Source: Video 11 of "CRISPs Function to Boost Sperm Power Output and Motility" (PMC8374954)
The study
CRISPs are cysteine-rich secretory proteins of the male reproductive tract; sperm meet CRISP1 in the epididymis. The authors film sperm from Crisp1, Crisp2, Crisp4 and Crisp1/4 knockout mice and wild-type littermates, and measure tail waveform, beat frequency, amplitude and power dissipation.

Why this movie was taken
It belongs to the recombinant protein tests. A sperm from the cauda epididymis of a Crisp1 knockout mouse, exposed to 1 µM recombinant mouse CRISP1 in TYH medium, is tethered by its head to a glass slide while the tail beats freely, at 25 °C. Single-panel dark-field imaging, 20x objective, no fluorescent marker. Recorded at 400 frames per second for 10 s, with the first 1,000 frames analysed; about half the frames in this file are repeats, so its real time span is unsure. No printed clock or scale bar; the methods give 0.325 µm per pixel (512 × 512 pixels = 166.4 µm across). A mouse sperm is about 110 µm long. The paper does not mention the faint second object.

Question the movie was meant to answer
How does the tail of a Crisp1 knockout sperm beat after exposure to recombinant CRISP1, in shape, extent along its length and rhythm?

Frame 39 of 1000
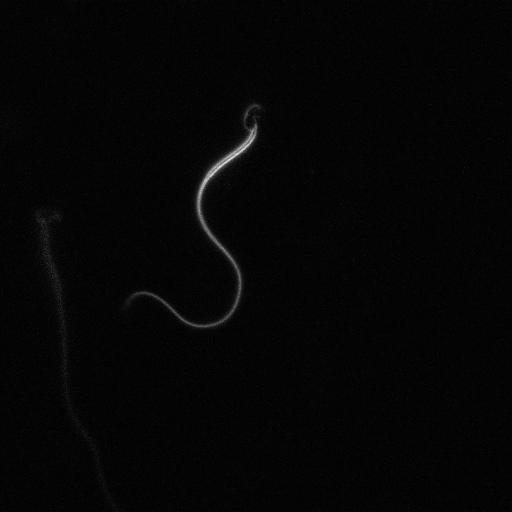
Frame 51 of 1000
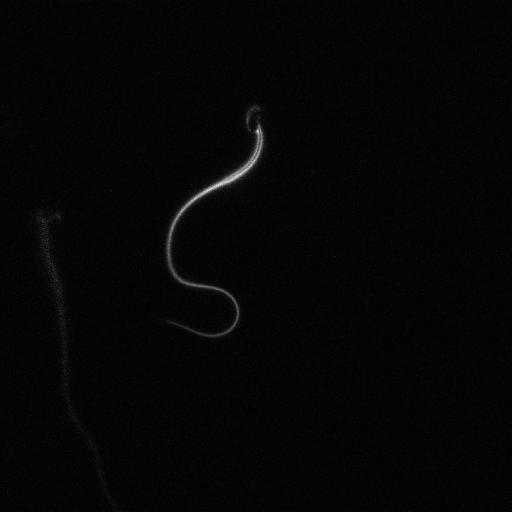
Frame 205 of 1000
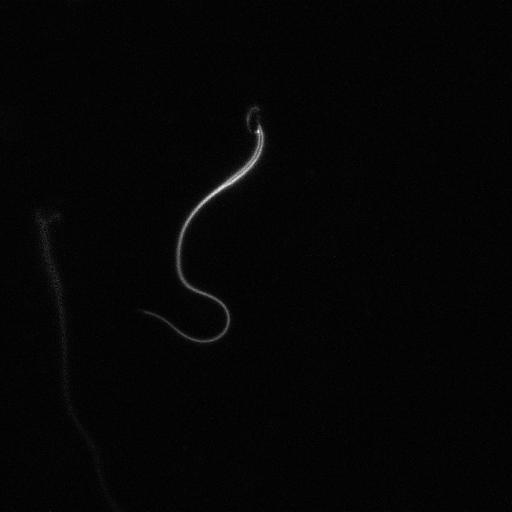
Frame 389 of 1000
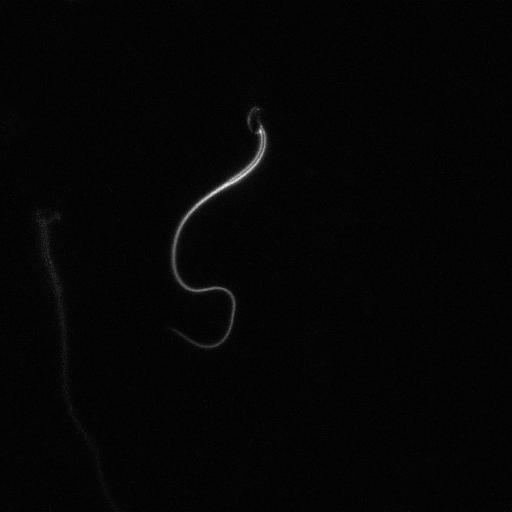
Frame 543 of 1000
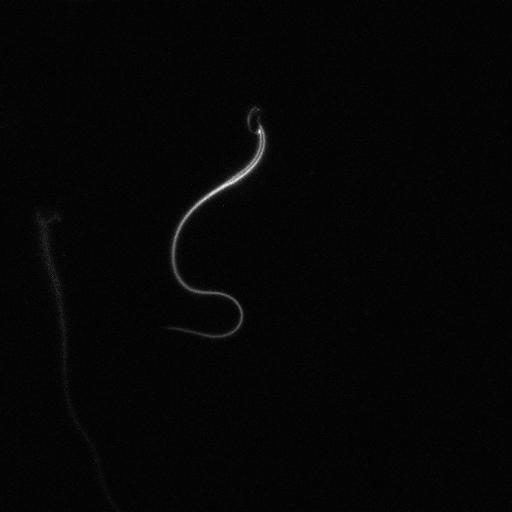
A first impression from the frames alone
Non-monotonic link between reverse-bend size and cycle length: moderately small bends go with short beats, the smallest with long ones. By eye on the kymograph, tall peaks (near frames 145, 430 and 867) go with cycles of about 51 to 56 file frames, and lower peaks (near 197, 482, 728 and 818) with about 41 to 49. The two lowest (near 245 and 315) break the trend, with about 70 and 63. If real, this suggests two regimes: a smaller bend normally completes sooner, but below some size the switch fails to trigger promptly. That would be a useful constraint on models in which curvature, sliding or transverse force controls dynein. With about 18 cycles and one lapse, it is only a lead.

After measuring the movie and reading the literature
Held bends near the head lengthen some beats
In one tethered mouse sperm, smaller backward tail bends usually go with shorter beats, but two neighbouring beats were both the smallest and the longest; in those two, the bend next to the head was held too long, as in 6 of 8 long beats counted in five sperm, and a size threshold for the backward bend is not supported.

The tail of this tethered sperm beats by forming a bend beside the head, then an opposite, reverse bend further along the midpiece. The first reader noticed that lower reverse bends went with shorter beats, except the two lowest, which went with the longest, and suggested a threshold below which switching fails.

The pattern is in the pixels. I traced the tail in every kept frame. Kymograph height is a fair stand-in for curvature 20-35 um from the neck (rho 0.94). Leaving out two long beats, bend size rises with beat length (rho 0.64, p=0.007, n=16). Those two, at frames 241 and 311, have the smallest bends there and last 66.5 and 62.8 file frames, against about 50. The link fades beyond 30 um.

The threshold is not supported. The two beats are adjacent, in effect one episode. A bend at frame 480, equal to them at 12-24 um, ends on time. No other scored movie repeats the pattern (0 of 4), though only one, other1, has clear lapses; its two longest beats follow ordinary reverse bends. The rising part is significant in 2 of 5 sperm.

What the two long beats share is the bend beside the head, held 36 and 30 frames against 21 and larger than usual. Across five sperm, 6 of 8 long beats show a prolonged hold, all six in this sperm and other1; the single long beats in other8 and other4 do not. The hold carries 0.70 of cycle-length variance here (0.53 without lapses), about 1.07 in other1, 0.86 in other10, 0.50 in other4 and only 0.05 in other8. So it is not a general rule. In other4, basal peak and hold run opposite, and in this movie's second long beat the remainder is also long.

Seen: the small reverse bends, the long holds, their coincidence. Untested: cause. The first weak reverse bend starts before the long hold, so a contribution, or a shared cause such as a change in motor activity, tether or tilt, remains open. Several windows were tried without correction.

The source paper's Figure 6, Supplementary Figure 6 and tables give averages and shape loops, not this relation. The nearest opened paper reports larger beats lasting longer in Chlamydomonas (PMC7616081); noisy cycle times are reported for this assay (PMC8159377). What remains is a modest lead: in some mouse sperm, long beats contain a basal bend held too long. Longer recordings with known frame times could test it.

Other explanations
1. Threshold in reverse-bend size (about 12%). For: step AICc 53.5 against 69.2 linear; the lapse bends are the two smallest at 20-35 um; the first weak bend precedes the hold. Against: two adjacent beats, in effect one episode; the bend at frame ~480 matches them at 12-24 um with an ordinary cycle; in other1 the two longest beats have reverse bends at percentiles 0.88 and 0.23. Of other1's four long beats, one (frame 675, percentile 0.12) does have a small bend.
2. Common cause (about 20%): a brief change in proximal motor activity, tether or out-of-plane tilt weakens the reverse bend and prolongs the basal bend. For: D against basal peak r=-0.52, p=0.026 with lapses, mostly due to them; the second long cycle also has a longer remainder. Against: no direct evidence; the head looks in place by eye. Tilt was not measured. It could underlie (b), so it is not cleanly separable from the leading account.
3. Artefact of timing or tracing (about 3%). Against: kept frames all differ, small curvature jumps, the distal tail keeps moving during the lapse, traces follow the tail. Caution: other1 and other8 give more cycles per 1000 file frames (26, 25) than a 400 fps clock and their likely captions (7.3 and 7.1 Hz) allow, so absolute times there are unsafe.

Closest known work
Nearest opened: PMC7616081, Chlamydomonas flagella: per-beat area and per-beat period strongly correlated, larger beats lasting longer. Same: within-cell size-period link. Differs: alga, whole-beat area. Left as new: the same kind of link for the proximal reverse bend in 2 of 5 mouse sperm, and long beats containing a prolonged basal bend in 2 of 5.
PMC8159377 (opened), same tethered mouse sperm assay: beating periodic but noisy, large variability in cycle times. Passages read do not link bend size with cycle length.
PMC10063217 (opened), ARCH model: moment switches at a critical curvature with hysteresis. Theory; no beat-by-beat lapse data in the passages read.
PMC5383814 and PMC4924999: search listings only. Ma et al. 2014 on amplitude and phase fluctuations: seen only in a reference list, not read. The literature before open access on bend initiation was not reachable, so absence from print is not shown.

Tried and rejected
First pass took the principal bend for the reverse bend through a curvature sign error; corrected in a check. Preceding or next cycle: no link without lapses. Bend size early in growth does not predict cycle length: rho 0.34, p=0.20. Reverse bend predicting basal hold without lapses: rho -0.04 at 4-12 um, 0.47 (p=0.07; r=0.55, p=0.028) at 3-9 um. The idea that basal hold sets cycle length in all sperm: rejected by other8 (share 0.01-0.12) and weak in other4 (0.18-0.65 by level). The claim that the rest of the cycle is fixed: fails for the main movie's second long cycle and for other8 and other4. In other1 hold and remainder trade off (rho -0.39, p=0.05), so part of the threshold-crossing split is shared between them. The opposite bend follows cycle length better than the reverse bend at 20-35 um in other1 (0.80) and other10 (0.76). Many windows and definitions were tried without multiple-test correction. A frame view of other1 failed, replaced in a check.

